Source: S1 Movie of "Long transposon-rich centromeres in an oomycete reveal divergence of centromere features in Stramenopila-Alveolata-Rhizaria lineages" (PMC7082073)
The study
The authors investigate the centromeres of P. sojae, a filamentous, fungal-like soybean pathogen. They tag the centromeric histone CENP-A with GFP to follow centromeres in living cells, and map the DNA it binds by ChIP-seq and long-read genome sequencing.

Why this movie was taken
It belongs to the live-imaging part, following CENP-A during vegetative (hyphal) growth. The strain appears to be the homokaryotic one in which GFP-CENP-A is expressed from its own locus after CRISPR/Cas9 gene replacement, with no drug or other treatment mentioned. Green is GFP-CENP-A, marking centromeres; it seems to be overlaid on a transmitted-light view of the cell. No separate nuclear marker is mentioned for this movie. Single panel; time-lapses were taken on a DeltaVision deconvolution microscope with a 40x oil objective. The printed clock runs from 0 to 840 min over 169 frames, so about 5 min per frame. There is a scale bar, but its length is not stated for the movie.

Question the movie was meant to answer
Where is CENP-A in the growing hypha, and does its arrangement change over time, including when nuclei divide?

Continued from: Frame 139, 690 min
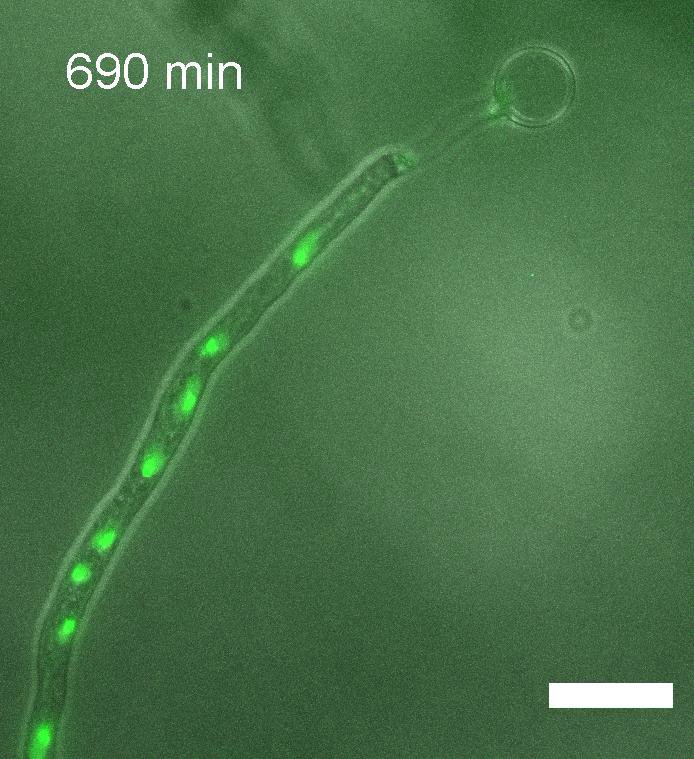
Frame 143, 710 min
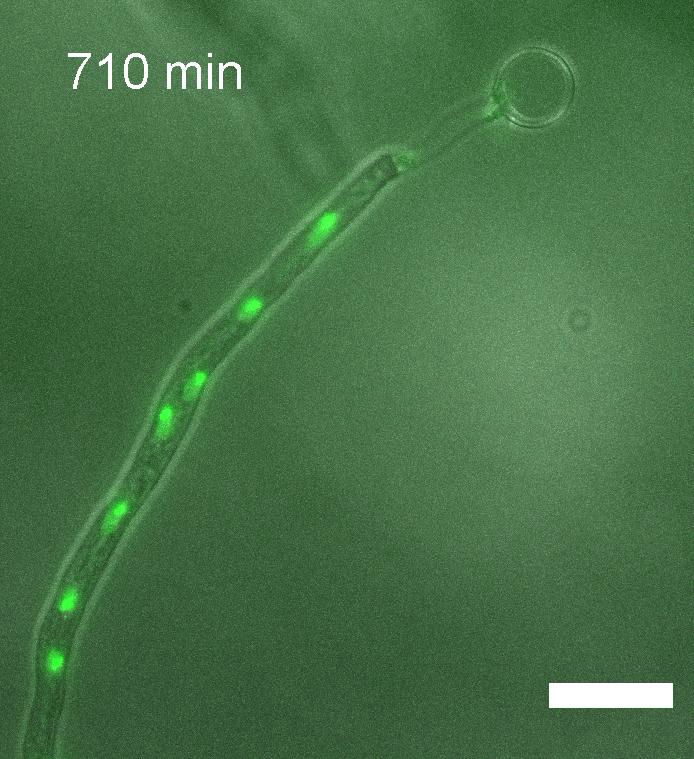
The nuclei are spreading out after mitosis, which relieves much of the crowding in this stretch of hypha. The five nearest the septum end up about 0.3–0.7 cyst diameters cystward, while the next two move about 0.4 tipward. The eighth leaves the field, so seven remain and none has visibly divided. Opposite net movement within one tube again favours motors over bulk streaming alone.

The third and fourth nuclei close in until their CENP-A clusters lie side by side at 705 min, then separate to about 0.6 cyst diameters by 710 min. This is an encounter between existing nuclei rather than a new division. Each keeps to its own side of the hypha throughout and the order is unchanged, so they more likely backed away than passed.

The fourth nucleus carries its cluster tipward at 690 min but cystward by 700 min, as it moves cystward; the third to fifth all face cystward at 710 min. The centromere end again often leads. The rear nucleus's signal stays elongated but unsplit, so the mitotic wave still has not visibly reached it.

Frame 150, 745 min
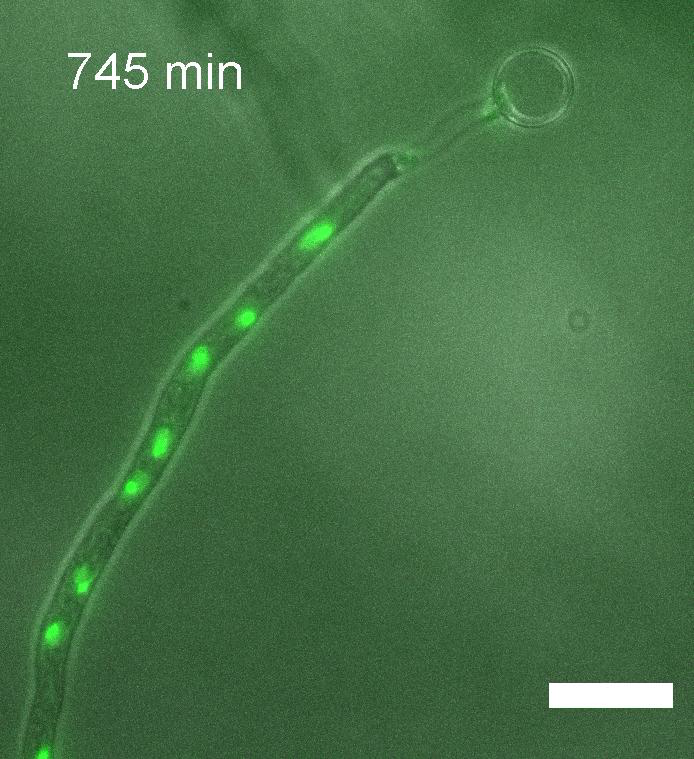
The nuclei keep trading places after mitosis, without a new division. Most surge tipward by 715 min, the second and fourth by about 0.8 cyst diameters in 5 min, then drift back, while the rear nucleus barely travels. Shared streaming or a common cytoskeletal pull could move neighbours together, with motors adding individual displacements.

At 735 min the fourth nucleus has one large CENP-A focus with haze on both sides, and only six nuclei are distinguishable. By 740 min two foci sit about one cyst diameter apart at the outer parts of their hazes. This resembles anaphase, but only about 80–110 min have passed since the last divisions here, seven nuclei are present both before and after, and the merged signal is close to the fourth and fifth added together. The fifth nucleus therefore most likely moved in, overlapped the fourth and separated. An eighth nucleus shows at the field edge by 745 min.

The rear nucleus's signal stretches, dimly at 720 min, and shortens without splitting, so it still lags the mitotic wave.

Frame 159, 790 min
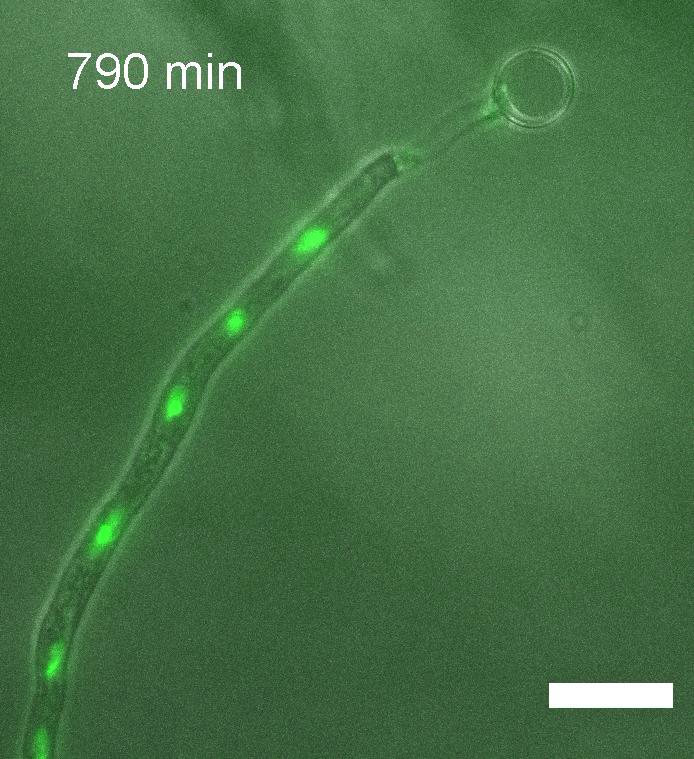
The nuclei keep shuttling through the shared cytoplasm with no clear division, 125–160 min after the last ones here. The fifth nucleus again shows the centromere end leading. It runs tipward with its CENP-A cluster in front by 750–760 min, returns with the cluster cystward by 770 min, the cluster covering about 0.8 cyst diameters, then reverses both travel and cluster at 775, 780 and 785 min. The centromeres thus switch ends within about 5 min, probably as opposing microtubule motors trade control through a nearby organising centre.

By 790 min the separate fourth and fifth foci are replaced by one with haze on both sides, as at 735 min. Its signal roughly equals the two nuclei added together, so two overlapping nuclei are likeliest, although early mitosis in one with the other carried tipward is not excluded.

The rear nucleus still has not divided, about 125 min after its neighbour. Its nuclear GFP-CENP-A signal has nevertheless kept rising and is now about as strong as its neighbours' was just before they divided. It was weaker than they were when the wave passed, so it may simply have been less advanced in its cycle; delayed or arrested now seems a better description than lagging, and proximity to the septum might contribute.

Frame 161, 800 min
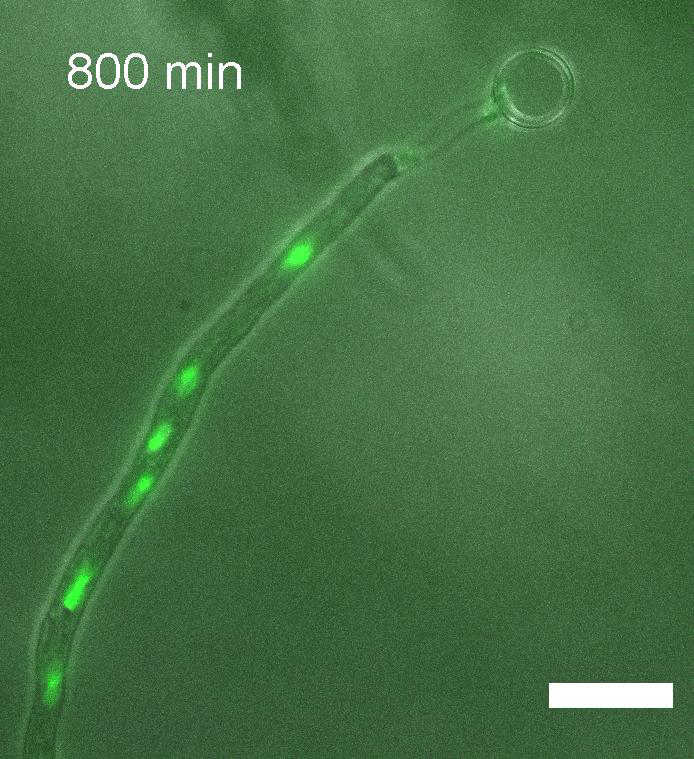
Two nuclei most likely separate after meeting in the middle of this stretch, since the single CENP-A focus with haze on both sides at 790 min gives way by 795 min to two foci flanking its former position. They are about one cyst diameter apart then and 1.5 by 800 min. The cystward one moves cluster-first with haze trailing behind it, as expected if a motor pulls its centromere end; the tipward one shows a broad cluster that fills most of its nucleus, so its polarity is unclear. Mitosis could give similar spacing, but no haze bridge joins the foci, separate fourth and fifth nuclei were present just before, and each of the pair is about as strong as those two were. Arrival of a nucleus from the tipward side remains possible but is not needed.

The second and third nuclei travel tipward by about 0.9 and 0.5 cyst diameters, crowding toward the cystward-moving fourth; such converging movement again argues against streaming alone. The rear nucleus advances only about a quarter diameter and stays undivided, still consistent with delay near the septum.

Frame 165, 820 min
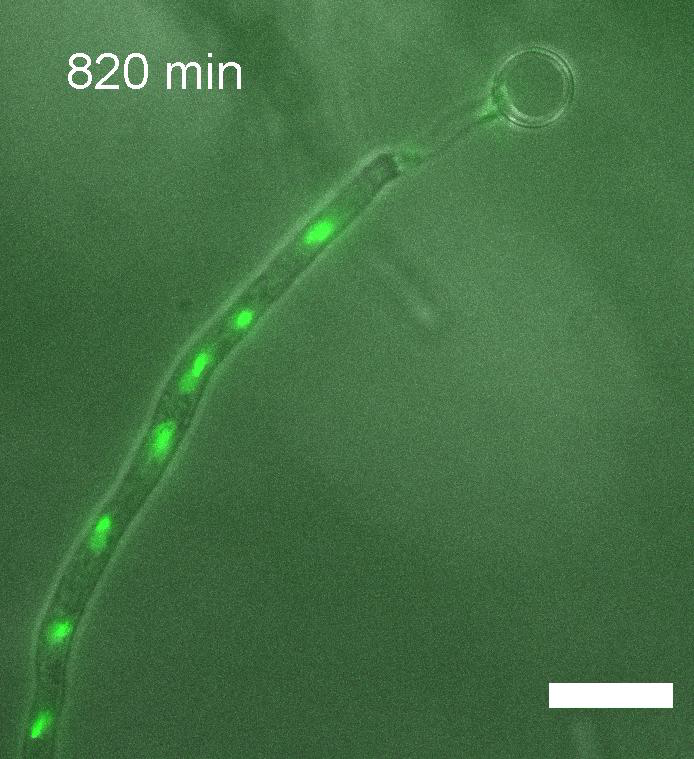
The nuclei in this stretch swing back toward the cyst and spread more evenly. From 800 to 820 min the second and third travel about one cyst diameter and the fourth about 0.65. The rear nucleus first drifts slightly tipward, then runs about 0.6 cystward between 810 and 815 min. Such a shared surge suggests streaming or a common cytoskeletal pull, but the sixth and the rear nucleus move differently, so individual motors probably add to it. The third and fifth carry their CENP-A clusters cystward with haze trailing, and the foremost nucleus's cluster switches to the tipward end as it runs that way by 810 min, again fitting centromere-led movement.

At 800 min the fifth focus is a bright rod; by 805 min two compact foci flank its position, about 0.8 cyst diameters apart, and seven nuclei are visible. This is more likely two nuclei overlapping, one of them coming from the tipward side, than division: there is no haze bridge, and the two foci together carry clearly more signal than the fifth nucleus had at 795 min, whereas daughters should share what their parent had. The rear nucleus stays undivided.

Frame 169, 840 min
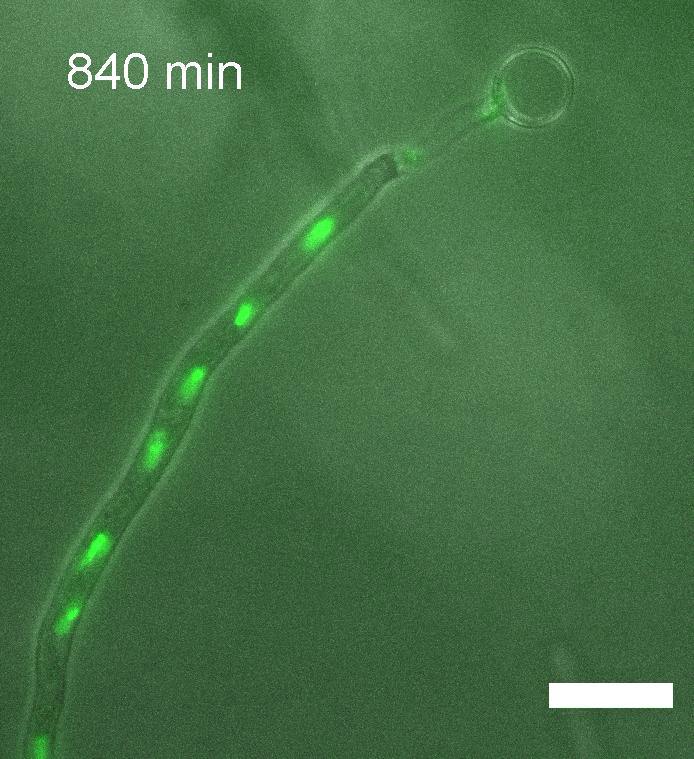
The nuclei shuttle rapidly but gain little ground: after 20 min most lie within about 0.2 cyst diameters of where they began. By 825 min the third to sixth move 0.3–0.8 diameters tipward while the rear two edge cystward. The fourth then swings back by about half a diameter, and the second and fifth follow by 835 min. The third and fourth approach with their CENP-A clusters facing at 830 min. The second, fourth and fifth lead cystward runs with their clusters, and the fourth and fifth also led tipward, further support for opposing motors pulling the centromere end.

Seven nuclei remain and no focus splits. No wave has followed the doubled focus at 805 min within 35 min, as one did after the division at 620–630 min, which also favours overlap or arrival there. The rear nucleus remains undivided, roughly 490 min after its last probable division, with a nuclear signal that has levelled off well above its neighbours'.

As the movie ends, each nucleus keeps one CENP-A cluster: centromeres stay gathered, reorienting as nuclei move and separating as two clusters at mitosis.

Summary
A germinating *P. sojae* spore, probably an encysted zoospore, becomes a coenocytic hypha whose nuclei divide and travel through shared cytoplasm. At 0 min one GFP-CENP-A focus marks probably a single founding nucleus. It apparently divides at 10–15 min, one daughter returning to the cyst, and both are in the hypha by 60 min; germinating *P. palmivora* cysts behave similarly [PMC6775453]. Tip growth draws on cyst reserves: as a probable vacuole expands, the cyst empties by 120 min. The cytoplasm retreats to the first bend by about 140 min, where a septum-like plug appears to seal off the vacated part, as in *P. infestans* germ tubes [PMC5306229].

Loosely synchronous divisions follow at 80–95 and 180–210 min, then in three nuclei at 335–375 min, and at 620–665 min as a wave running back toward the septum. Intervals in this older stretch lengthen from about 65–85 min to 150–185 and then roughly 285–320 min, if nuclei keep their order. Between divisions nuclei shuttle both ways, often in opposite directions, so microtubule motors probably supplement streaming. The rear nucleus does not divide again. At 840 min seven nuclei are visible, each with one cluster.

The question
The movie answers this partly. CENP-A stays gathered in one focus per nucleus during growth, compact in most nuclei and broader before division; haze outlining the nuclei, clear from about 145 min, places that focus at one end of many of them (225, 545 min). The cluster's arrangement persists, but its orientation can reverse within 5 min (300–315, 480–500, 770–785 min). At division one focus becomes two without obvious scattering, and the foci lie at opposite ends of a haze bridge (185–190, 335, 375, 625, 660–665 min). Some foci dim or broaden just before they split (90, 205 min).

Without nuclear or spindle markers, some apparent splits are more likely overlapping nuclei (740, 795, 805 min): nuclear counts or summed signal fit two nuclei better than a dividing one, whereas several clear divisions conserve the parent's signal. Five-minute sampling could miss brief dispersal, the brightest foci are saturated on display, and individual centromeres are unresolved. The tip leaves view before 170 min, so later behaviour there is unknown.

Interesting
1. The centromere end leads moving nuclei. From 195 min on, when a nucleus shifts by more than about a quarter of a cyst diameter in 5 min, its cluster ends up on the leading side in about 93% of 151 steps, against 50% by chance, and often switches ends between steps. In *P. palmivora*, centrin marks the leading tip of stretched, actively moving nuclei but the rear of nuclei dragged by flow [PMC6775453], so this pattern suggests pulling more than drift. Centromeres may be tethered near that organising centre, as around fission yeast spindle pole bodies [PMC9616734]. Confidence is fairly high for the pattern, moderate for the cause; slow drifts are exceptions (545 min). Image CENP-A with centrin and tubulin markers, then depolymerise microtubules or inhibit dynein.

2. The haze bridge between separating foci suggests that the envelope stays closed and retains unincorporated CENP-A. Confidence is moderate: closed mitosis is reported in *P. palmivora* [PMC6775453], but overlap can mimic a bridge (680 min). Image a nuclear-pore marker and a freely diffusing nuclear reporter at sub-minute intervals.

3. The rear nucleus skips the 620–665 min wave and stays undivided about 490 min after its last probable division, although it shares cytoplasm with dividing neighbours. When the wave passed, its nuclear GFP-CENP-A signal was only about 70% of theirs; it reached their pre-division level by about 770–790 min and then levelled off. It may have been less advanced, then delayed; position near the septum, limited regulators or DNA damage could contribute. That it failed to divide is fairly certain; the cause is a guess, since signal is only a rough guide to cycle stage. Compare many hyphae, measure DNA content for G1, G2 or polyploid arrest, and image a cyclin reporter.

